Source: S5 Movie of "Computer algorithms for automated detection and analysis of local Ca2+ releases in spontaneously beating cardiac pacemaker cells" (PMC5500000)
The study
The authors isolate single sinoatrial node (pacemaker) cells from rabbit and guinea pig hearts, film calcium in two dimensions while the cells beat spontaneously, and write software to detect and follow local calcium signals, as distinct from the whole-cell calcium transient that goes with each action potential.

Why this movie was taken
It is a sample analysis of one guinea pig cell at about 35 °C, with no drug treatment mentioned. The cell is loaded with the calcium dye fluo-4 (brighter when calcium rises) and filmed with a PCO.edge 4.2 CMOS camera, x63 oil lens, 100 frames/s (10 ms per frame); stated duration 1370 ms. Two stacked views of the same cell: the upper is greyscale fluorescence; the lower has a bluish tint and a yellow outline, apparently the software's cell area. Coloured borders mark events the software detects. Background outside the cell appears masked. No clock or scale bar is visible; whether motion correction was applied to this cell is not stated.

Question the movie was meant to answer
Where and when do local calcium signals occur in this cell, and how do they change over time?

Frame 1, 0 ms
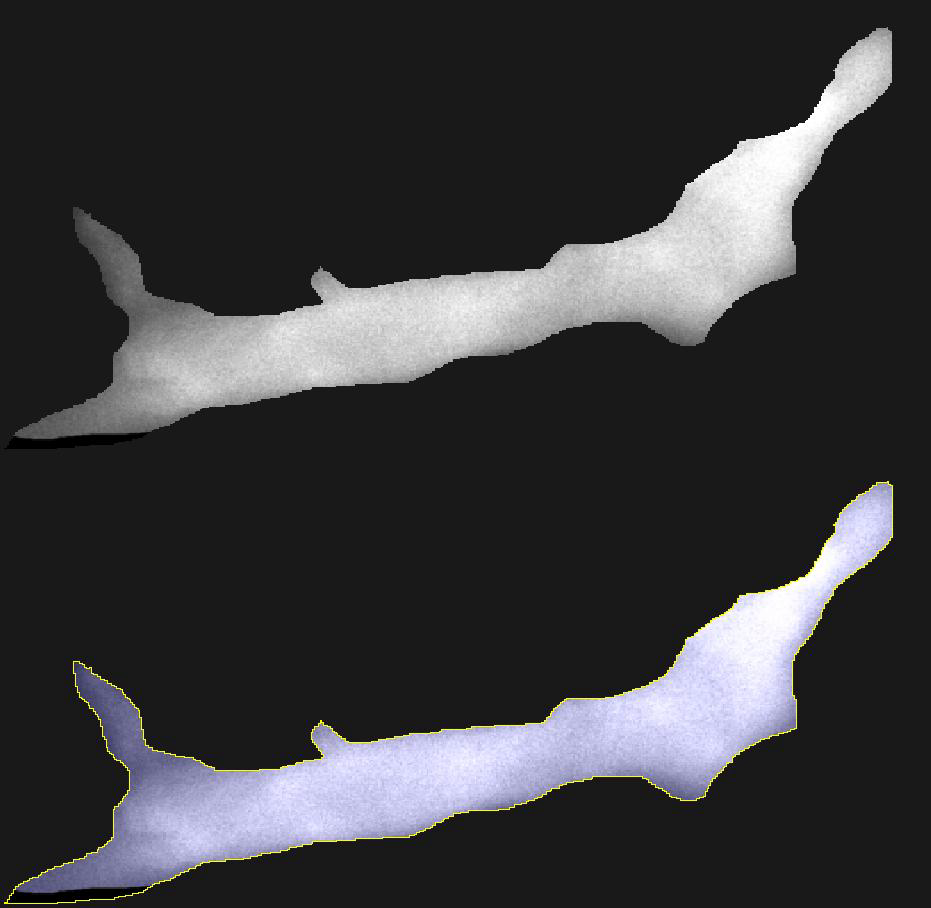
This is a single pacemaker cell from a guinea pig sinoatrial node, long and slender with a forked end and a tapering opposite end, and it fires action potentials without any outside stimulus. Its sarcoplasmic reticulum stores calcium, pumped in by SERCA and released through clusters of ryanodine receptors. In work on such cells, each action potential opens L-type calcium channels, which trigger release almost everywhere at once, giving the whole-cell transient. Later, as the store refills and the receptors recover, some clusters fire on their own during diastolic depolarization. The sodium-calcium exchanger expels that calcium, carrying net positive charge inward and helping bring the membrane to threshold. The movie asks where and when these local releases arise, and whether they spread or merge before the next beat.

At this moment fluo-4 is bright and diffuse through most of the cell body, with no discrete release site and no event outlined by the software. That fits a cell in a whole-cell transient, probably at or after its peak, but one frame gives no resting level for comparison. The brighter broad end and dimmer forked processes may reflect cell thickness and dye content as much as calcium, so they cannot yet be read as release sites.

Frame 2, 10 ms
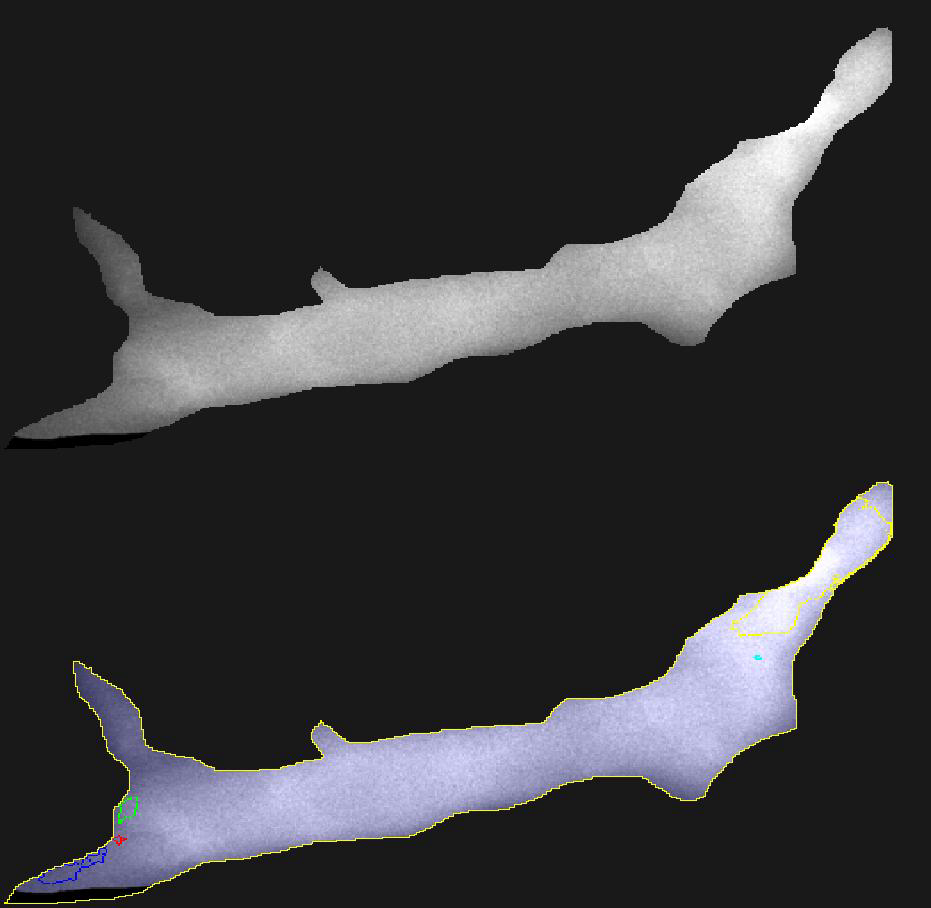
The cell is clearing calcium from its cytosol: fluo-4 dims together along the shaft and broad end by about a tenth in 10 ms, with no travelling front. This supports the earlier reading of a whole-cell transient past its peak. SERCA probably pumps most of that calcium back into the store while the sodium-calcium exchanger expels the rest. The fall is steep, but the terminal process loses only about 1% in the same step, so a lamp or display change is not the cause.

The narrow neck leading into the tapering end stays brightest, and the software now outlines a large event there, with a speck in the broad end and three small patches around the fork. None of these regions is visibly brighter than before, so the outlines do not yet show new release. They may mark places where calcium lingers while the rest of the cell falls, perhaps through late release or slower removal in the neck, where near-saturated brightness could also hide a decline. A true local release should rise again against the dimming background.

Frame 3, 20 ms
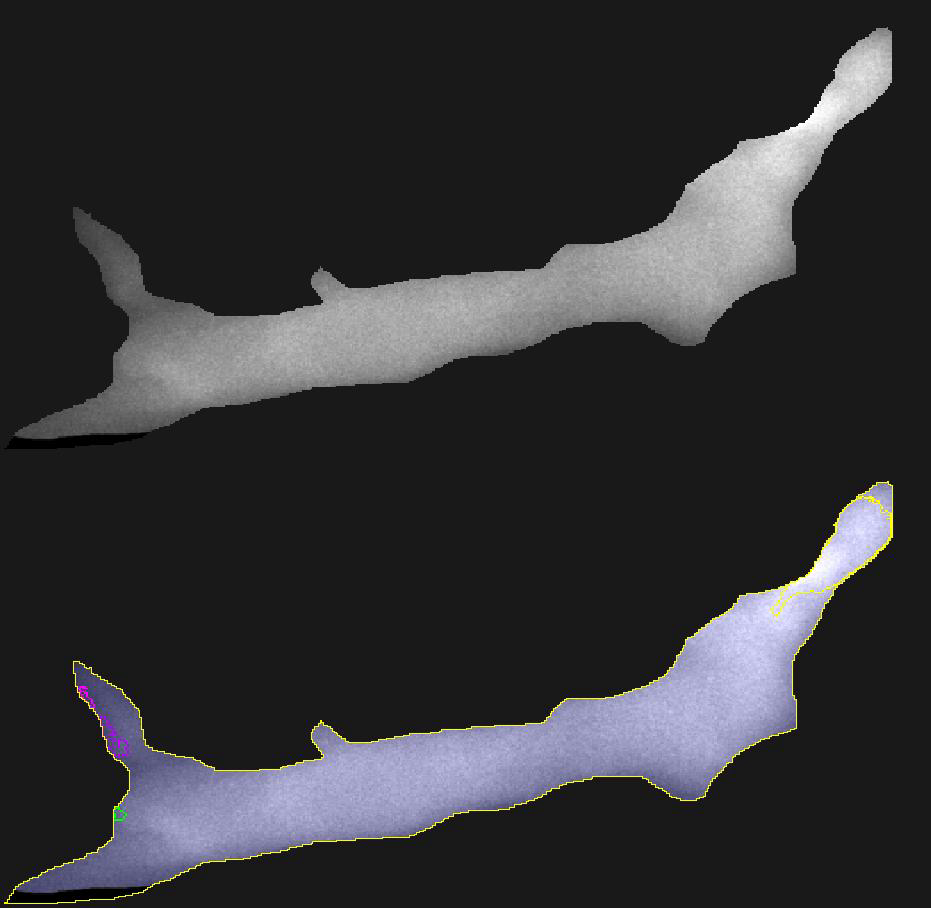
The cell keeps removing calcium, but not evenly: fluo-4 falls another 10–12% through the shaft and broad end, while the neck loses about 5% and the terminal process beyond it about 3%. A second drop at nearly the same pace, with one end lagging, supports a real decline of the transient, probably through SERCA and the sodium-calcium exchanger.

The detected event in the neck has withdrawn from the broad end and now fills nearly all of the terminal process except its extreme tip. Calcium may be spreading outward there, by diffusion or by release from successive ryanodine receptor clusters. Equally, this process may simply be clearing later than the body. The second reading fits better, since no part of it brightens and no front is visible.

At the fork, most of the earlier detections have gone and new fragments line one process without obvious brightening. Such brief, shifting detections in dim cytoplasm are probably noise rather than repeated release.

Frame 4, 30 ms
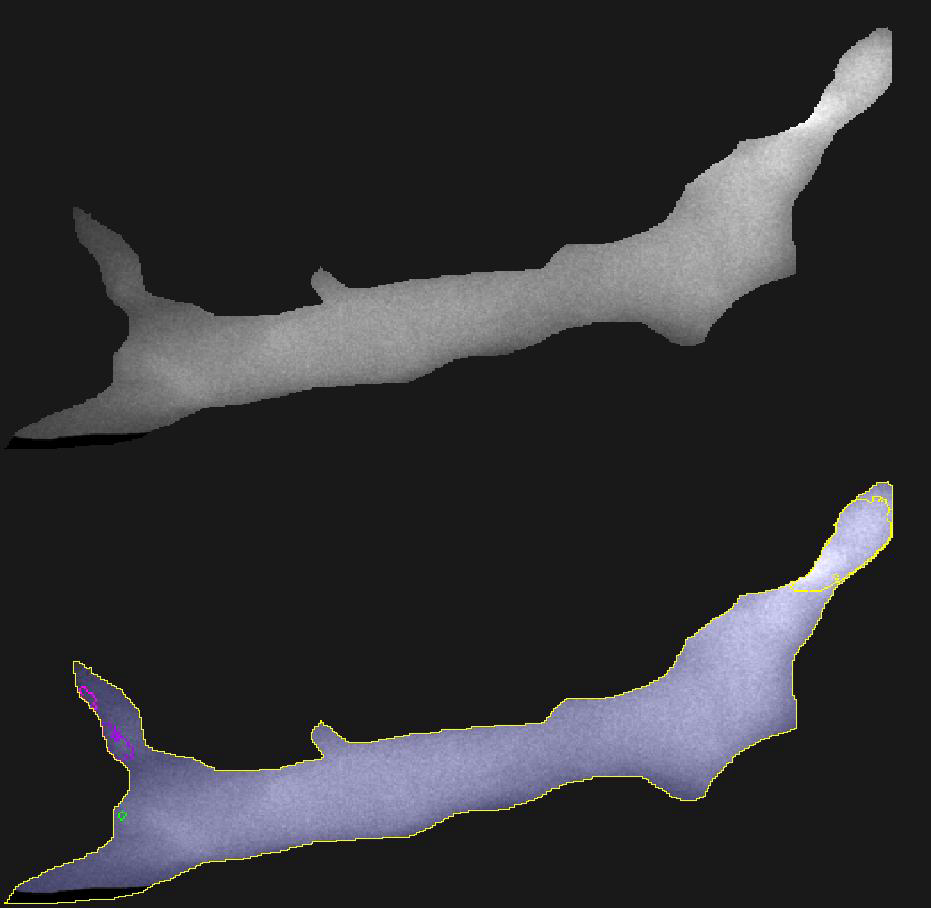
The cell is still clearing calcium, and the process beyond the neck now joins the decline properly. Fluo-4 dims through the shaft and broad end in a third successive step, by about 9%, with no front and no brightening. The terminal process loses about 6%, twice its loss in the previous 10 ms, and the event outlined there shrinks at both ends, pulling back from the broad end and a little from the tip.

That weakens the idea, raised in the last note, that release was spreading outward there. The process more likely holds leftover calcium from the same transient, released later or removed more slowly, perhaps because it has fewer SERCA pumps or exchangers for its volume, which this movie cannot test.

At the fork, the detections persist in much the same places, so they are less random than I suggested. They still show no brightening and mostly follow the cell's edge, where slight movement as the cell relaxes could mimic a calcium signal.

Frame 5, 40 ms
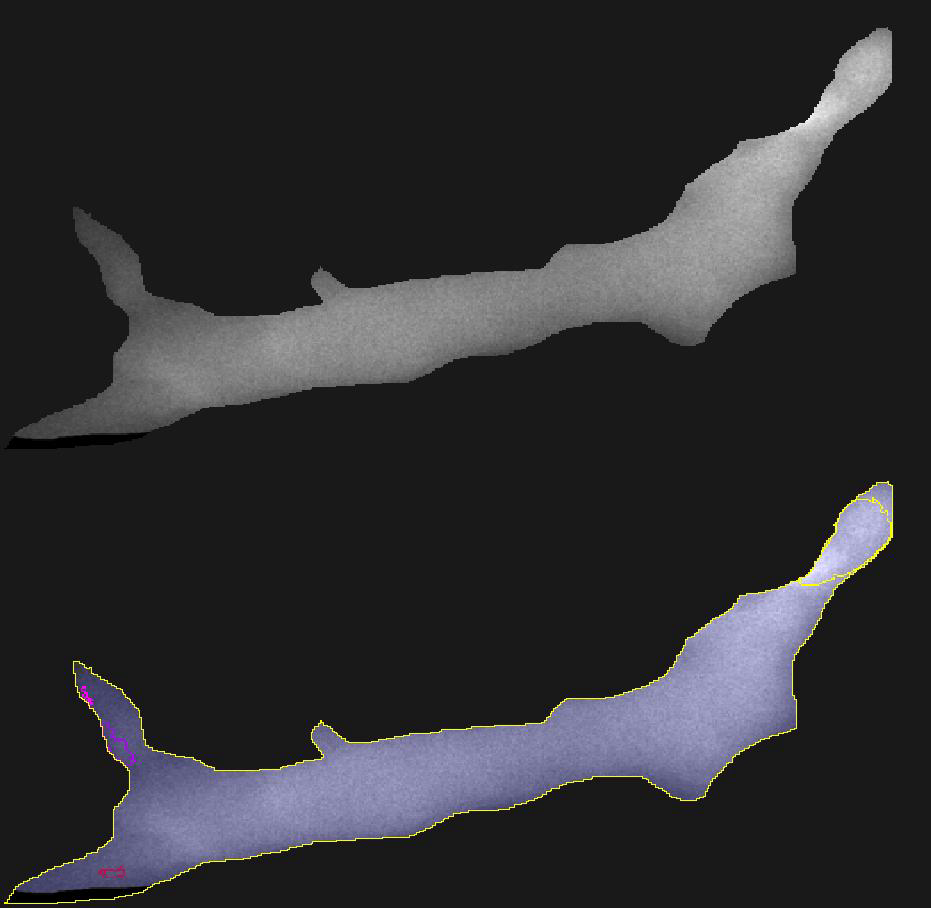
The cell is still emptying its cytosol of calcium, and each region seems to do so largely on its own. Fluo-4 dims again through the shaft and broad end, and the neck and terminal process fade with them while remaining brightest. Buffered calcium in heart cells typically diffuses only about a micrometre in 10 ms, so the neck's excess probably leaves through nearby SERCA pumps and exchangers rather than draining into the body. The detected event fits this: its border draws back slightly further toward the terminal process, with no brightening on either side.

No site in the shaft or broad end fires on its own. That is expected this early, when ryanodine receptors are probably still refractory and the store only partly refilled.

At the fork, the detections along one process thin out, the speck between the branches is gone, and a small patch is outlined in the other process without visible brightening. This turnover favours noise or slight movement over release.

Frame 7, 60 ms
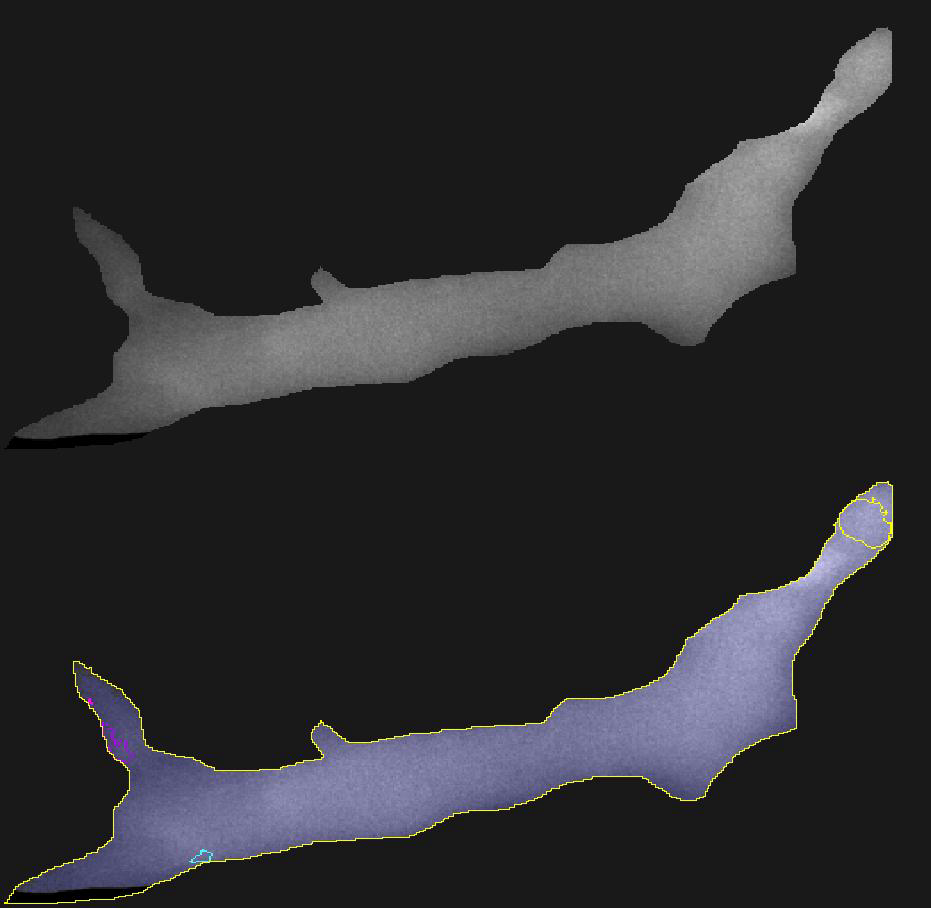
The cell goes on clearing calcium, and the last region to settle is now the rounded part of the terminal process. Fluo-4 falls further through the shaft, broad end, neck and process, with no front or rebound. The detected event retreats from the neck and is confined to that rounded part by 60 ms.

The neck is still the brightest part of the cell, yet it now lies outside the event. If the software judges signal against a local or resting level, which is a guess here, part of the neck's brightness is lasting, from dye content or cell thickness. I was therefore too quick to treat all of it as excess calcium. The event's shrinkage looks like residual calcium being removed, neck first, rather than release moving outward.

Near the base of the lower forked process, three small patches are outlined at 50 ms and one remains at 60 ms. None visibly brightens, so early ryanodine receptor firing there remains unproven.

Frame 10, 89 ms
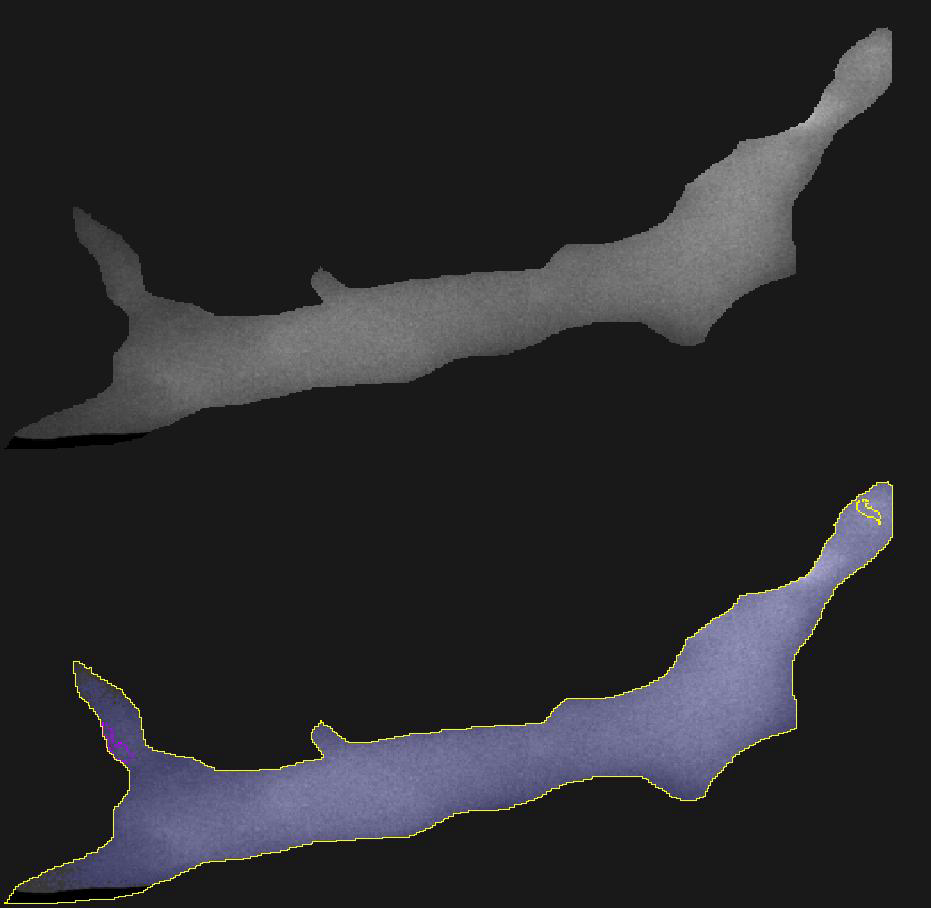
The cell is still lowering its cytosolic calcium, now in smaller steps: three frames dim the shaft and broad end only modestly, compared with the steep early drops. Slowing is expected as calcium falls, because SERCA and the sodium-calcium exchanger both work more slowly with less calcium to bind.

In the terminal process, the detected event shrinks at every frame, from most of the rounded part to a thin sliver near the tip, without any rebound. This strengthens the reading of residual calcium being cleared, with the region near the tip last to settle.

Elsewhere, the patch near the lower forked process is gone by 69 ms, and a speck at the edge of the broad end is outlined only at 79 ms. Neither brightens visibly, and calcium sparks in heart cells usually take tens of milliseconds to fade, so a one-frame detection is probably noise. The upper forked process keeps its edge detections, also without brightening. Convincing diastolic release has yet to appear.

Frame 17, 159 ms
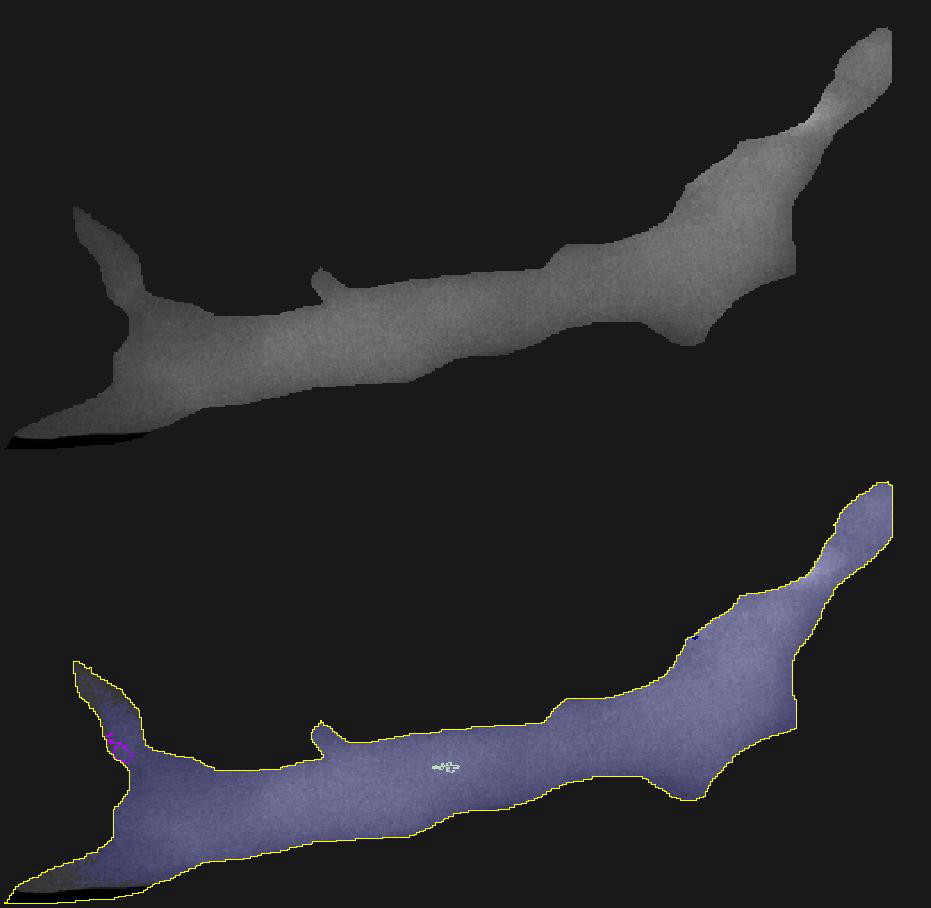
The cell already releases calcium locally while its transient is still fading. Fluo-4 keeps sinking gently through the shaft, broad end and terminal process, and the detected event in that process is gone by 99 ms and does not return, which completes the picture of leftover calcium being cleared. The neck stays brightest without being outlined, so its lasting brightness probably reflects dye or thickness.

Against this falling background a few sites rise again, which slow clearance cannot do. The base of the upper forked process brightens from 99 ms, peaks about 7% higher at 119 ms and has faded by 139 ms. Weaker rises of 3–5% follow in the broad end at 119 ms, in the shaft near its junction with the broad end at 139 ms and by the fork at 149 ms. Each lasts a few tens of milliseconds and stays put, as expected when ryanodine receptors open and close.

These clusters are active early. They may not have opened in the transient, and so were not refractory, or they may have recovered quickly; the movie cannot tell. The other edge detections in the upper process show no such rise and may still be movement.

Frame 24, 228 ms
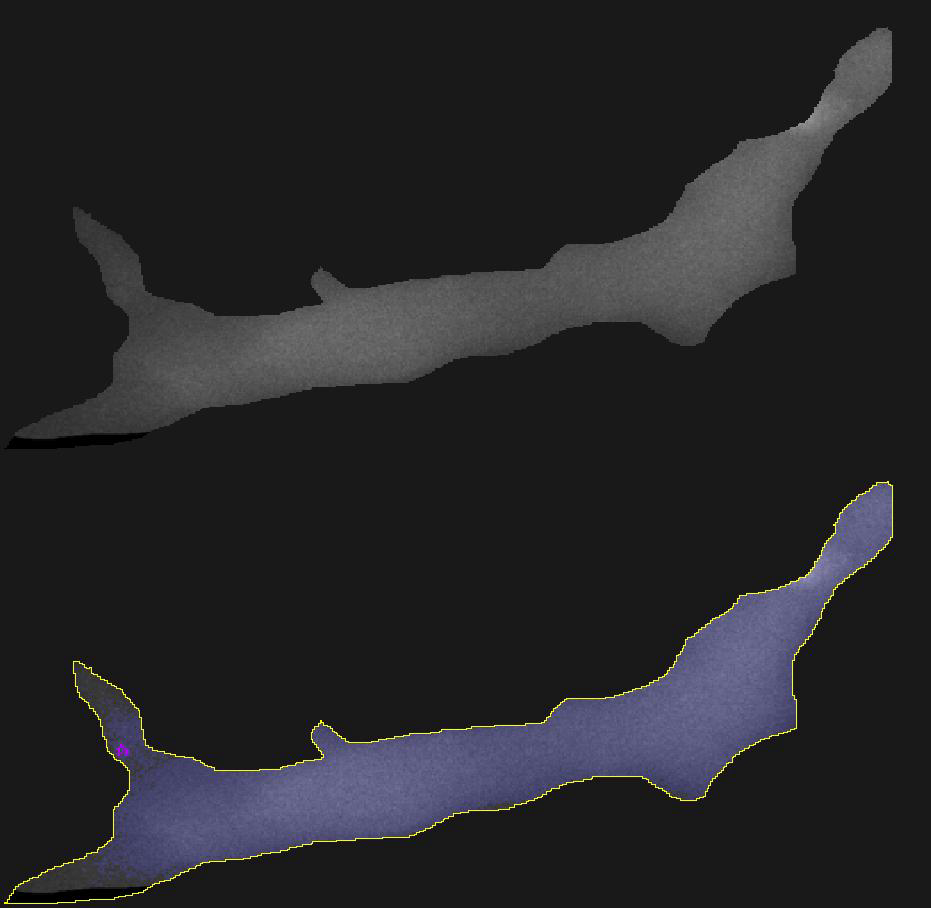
The cell goes on firing single, weak local releases in the tail of its calcium transient. Fluo-4 dims a little further over these 70 ms through the shaft, broad end and processes, as removal by SERCA and the exchanger probably approaches balance with resting calcium entry and leak, while the store refills.

The clearest release lies in the body near the fork: outlined small at 179 ms, it widens and brightens by about 5% in one step at 189 ms, then shrinks in the same place by 199 ms and is lost. A second, at the upper margin of the shaft beyond the stub, rises about 9% to a peak at 199 ms and fades within 20 ms. The stub itself brightens by about 7% between 199 and 218 ms. All three rise while the cytosol around them falls, so they are probably brief openings of ryanodine receptor clusters. None spreads or recruits neighbours.

The other small outlines, along both margins of the shaft and at the edge of the broad end, mostly vanish by the next frame and remain close to noise. By 228 ms only the patch at the base of the upper forked process remains. It has shown no rise in this interval, which favours slow local clearance or a fixed offset in the software's baseline.

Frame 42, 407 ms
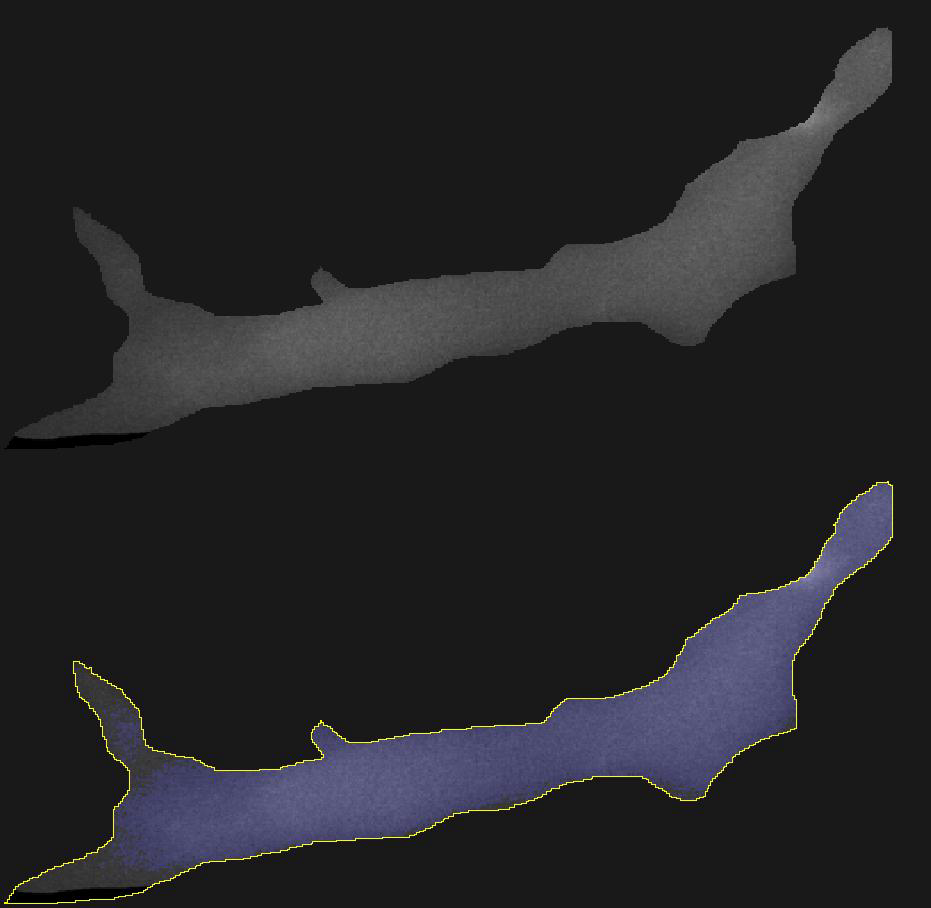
The cell is nearing its diastolic calcium level and is quieter than before: fluo-4 sinks another 10% or less over these 180 ms, evenly through shaft, broad end and processes, with no general rebound, and local release is sparse. The store is probably refilling while its ryanodine receptors recover.

Two detections do coincide with a small rise of about 4%: one in the broad end at 347 ms and one at the lower margin of the shaft at 377–387 ms. Each stays compact and is gone within about 30 ms, so both are probably weak releases; the second lies beneath the membrane, close to the exchanger. Other outlines along that margin, at 258 and 318 ms, show little or no brightening and could be chance.

At the base of the upper forked process, the patch shrinks and is gone by 318 ms, yet one reappears there, larger, at 377 ms. That counts against the fixed offset or slow clearance I proposed, but neither appearance comes with a clear rise, so noise or movement is likelier than release. By 407 ms no release is under way in the cell body, so no build-up toward the next beat is evident.

